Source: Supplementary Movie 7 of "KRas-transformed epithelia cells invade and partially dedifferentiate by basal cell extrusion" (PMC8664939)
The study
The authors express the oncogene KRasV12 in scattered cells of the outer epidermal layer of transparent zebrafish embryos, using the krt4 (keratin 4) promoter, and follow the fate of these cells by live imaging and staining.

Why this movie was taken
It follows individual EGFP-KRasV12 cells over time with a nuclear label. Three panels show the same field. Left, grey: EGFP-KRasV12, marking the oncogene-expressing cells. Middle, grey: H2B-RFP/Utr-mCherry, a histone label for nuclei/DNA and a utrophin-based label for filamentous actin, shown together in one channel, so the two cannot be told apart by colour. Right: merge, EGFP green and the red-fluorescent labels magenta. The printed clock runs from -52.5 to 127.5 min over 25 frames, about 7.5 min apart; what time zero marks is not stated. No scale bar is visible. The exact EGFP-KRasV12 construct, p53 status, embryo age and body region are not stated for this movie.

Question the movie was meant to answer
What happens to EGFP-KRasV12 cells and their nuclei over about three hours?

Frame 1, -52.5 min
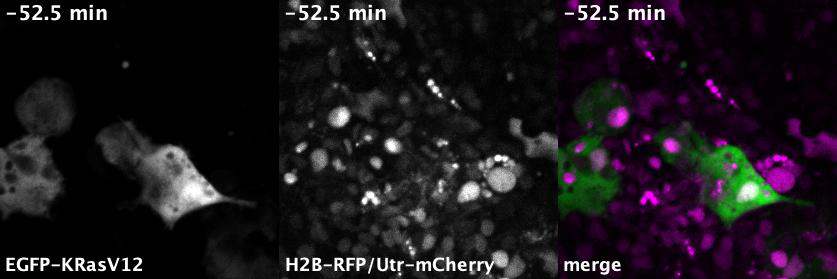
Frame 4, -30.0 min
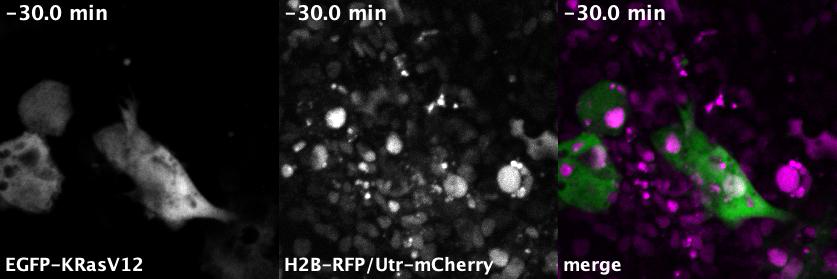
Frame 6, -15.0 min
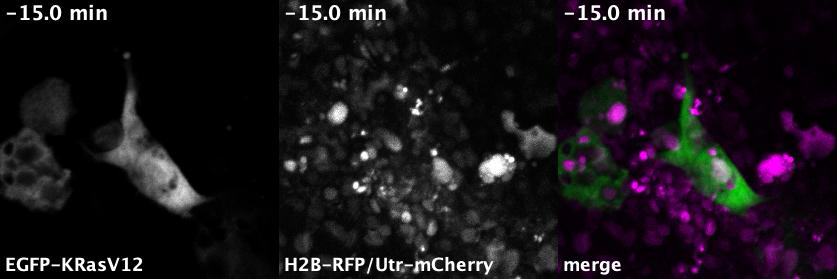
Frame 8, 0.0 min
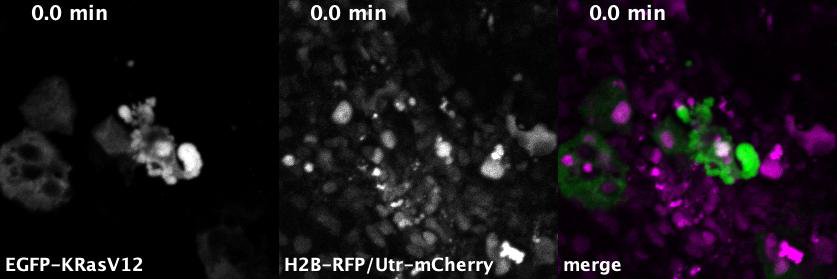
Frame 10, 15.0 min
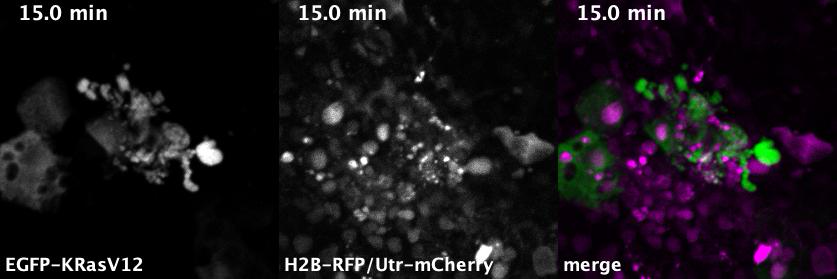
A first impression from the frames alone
The dying cell's remains end up looking like the granular body that sat beside it at the start, suggesting repeated rounds of death and digestion. Seen: at -52.5 min the EGFP-negative body is a large, pale red-fluorescent sphere with a cap of bright granules. From about 105 min the remains of the dead cell have a similar layout: an EGFP-poor, pale red-filled sphere, a bright body against it and a row of satellite granules. The smooth second sphere nearby also resembles the early pale sphere. Inference: the starting body may be an older EGFP-KRasV12 corpse whose EGFP has already been lost, so EGFP-negative remnants would hide earlier deaths and the true death rate would be undercounted. The body's shrinkage before the collapse would then be a late digestion stage. The notes call it a phagocyte or an older corpse but do not use the end state as a template for it.

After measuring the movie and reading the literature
Some dying-cell fragments come to resemble neighbour
Of six green fragments followed from one dying cancer-gene-carrying skin cell, two lost their green label and turned into red balls resembling a non-green ball already present beside the cell, but nothing shows where that earlier ball came from.

The decisive test, a lineage or macrophage marker on the starting body, cannot be run on these files. The origin of that body is therefore untested, and everything below comes from one cell death in one movie.

Before a KRasV12 skin cell dies in this embryo, a smooth red ball without green, capped with granules, lies beside it. Afterwards, of six green fragments that could be followed, two lost most of their green and became red balls of similar look. Two stayed green to the end, and two faded without a detected red ball. So the likeness is real for two of six fragments and is not the general fate of the remains.

For the smooth blob, green fell from saturation to about 74 within three frames while live cells nearby held steady, and green does not leak into red. Its red then stayed flat for four frames and doubled in a single interval, as did the other converter's. That fits a fusion event, but focus could contribute, and the nearby granules do not settle it.

The first reader's picture also needs correcting. The bright ball in the final layout is probably the starting body itself, only about 3 pixels from its last position at the key interval. Part of the likeness is then one object seen twice. Against this, the object had dimmed and then doubled in red in that interval, and the KRasV12 nucleus had just been lost from view.

The best account is a phagocyte or engulfing neighbour already carrying red material. The authors report that fragments are engulfed and rapidly lose EGFP and attribute this to acid quenching. Supplementary Figure 2a shows the starting body unmarked and follows one converting fragment. Successive corpse uptake by one macrophage is known, as is uptake of Ras-transformed cells by zebrafish leukocytes.

Whether the earlier cargo was another KRasV12 cell is open and, in my view, unlikely: about 0.2. Red objects without green are common in the field, and the label is not confined to KRasV12 cells. 'Repeated rounds of death' therefore rests on one observed death and one body of unknown history. An undercount is possible in live EGFP movies. For the paper's fixed counts, plotted as a share of EGFP-positive cells, antibody staining should recover quenched EGFP but not degraded EGFP; this was not tested. Five other movies offered no fair test. An acid-stable lineage tag with a macrophage marker, started hours earlier, would decide it.

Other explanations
1. B's sphere is an older EGFP-KRasV12 corpse (the first reader's reading; a subset of the main account), about 0.2. For: 2 of 6 known EGFP fragments end with this look, and S1 and S2 lost most EGFP within about 1-1.5 h. Against: 2 of 6 stayed green for the rest of the movie; EGFP-negative red objects are common (7-11 in each of seven sampled frames, B or its successor among them) and the red label also marks EGFP-negative cells, so other dying cells could supply the cargo.

2. B is an intact EGFP-negative cell or large nucleus, about 0.25. For: smooth uniform red. Against: about 26 px against about 21 px for the KRas nucleus, granule cap, marked shrinkage.

3. The late bright ball is the condensed KRas nucleus rather than B, about 0.3 for that object only. For: intensity jump, green overlap at frame 12, KRas nucleus not followed after frame 9. Against: about 3 px continuity with B; the nearest other red cluster at frame 11 is about 40 px away.

4. Focus change accounts for much of B's dimming and the red jumps, about 0.2. For: abrupt jumps in B, S1 and S2. Against: the field red median moves only 16 to 18 at frames 11-12, and S1 keeps a similar outline.

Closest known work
Nearest: PMC8664939 (source, opened) already reports engulfment and rapid EGFP loss in this same movie. Left as new: the unmarked starting body, the red filling of 2 of 6 fragments, and the correction that the late bright ball is probably the starting body.

PMC7612538 (opened, passages): one macrophage takes successive corpses, followed with an acid/apoptosis reporter; differs in organism and has no oncogene.
PMC3001901 (opened, passages): zebrafish neutrophils and macrophages engulf HRasV12 cells, and macrophages hold large red debris; no EGFP-to-red time course in the passages read.
PMC9674339 (opened, passages): zebrafish microglia engulf dead neurons one at a time.
PMC4553390 (opened, passages): about 10 um phagosome-like structure in zebrafish microglia.
PMC13522565 (opened, passages): zebrafish embryonic epithelium engulfs apoptotic cells, so the host need not be a macrophage.
PMC11024195 (title and opening only): tandem probe for corpse acidification.

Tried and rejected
Bleed-through into red: rejected. Whole-frame dimming as the cause of S1's main green loss: rejected for frames 15-18, not for the late decline.
Claim that fragments in general turn into red spheres: rejected, 2 of 6.
Granule contact as proof of fusion: not usable, since the count includes the bright ball, dips to 21 at frame 18 and shows no steady rise before filling.
Counting EGFP-negative red objects as hidden KRas deaths: not valid, the label is not KRas-specific.
Identity of the late bright ball: only probable.
Replication: five movies opened, no fair test.
Order of work: the movie legend was opened with the first measurement, and the paper's text was read before the tracking was finished.

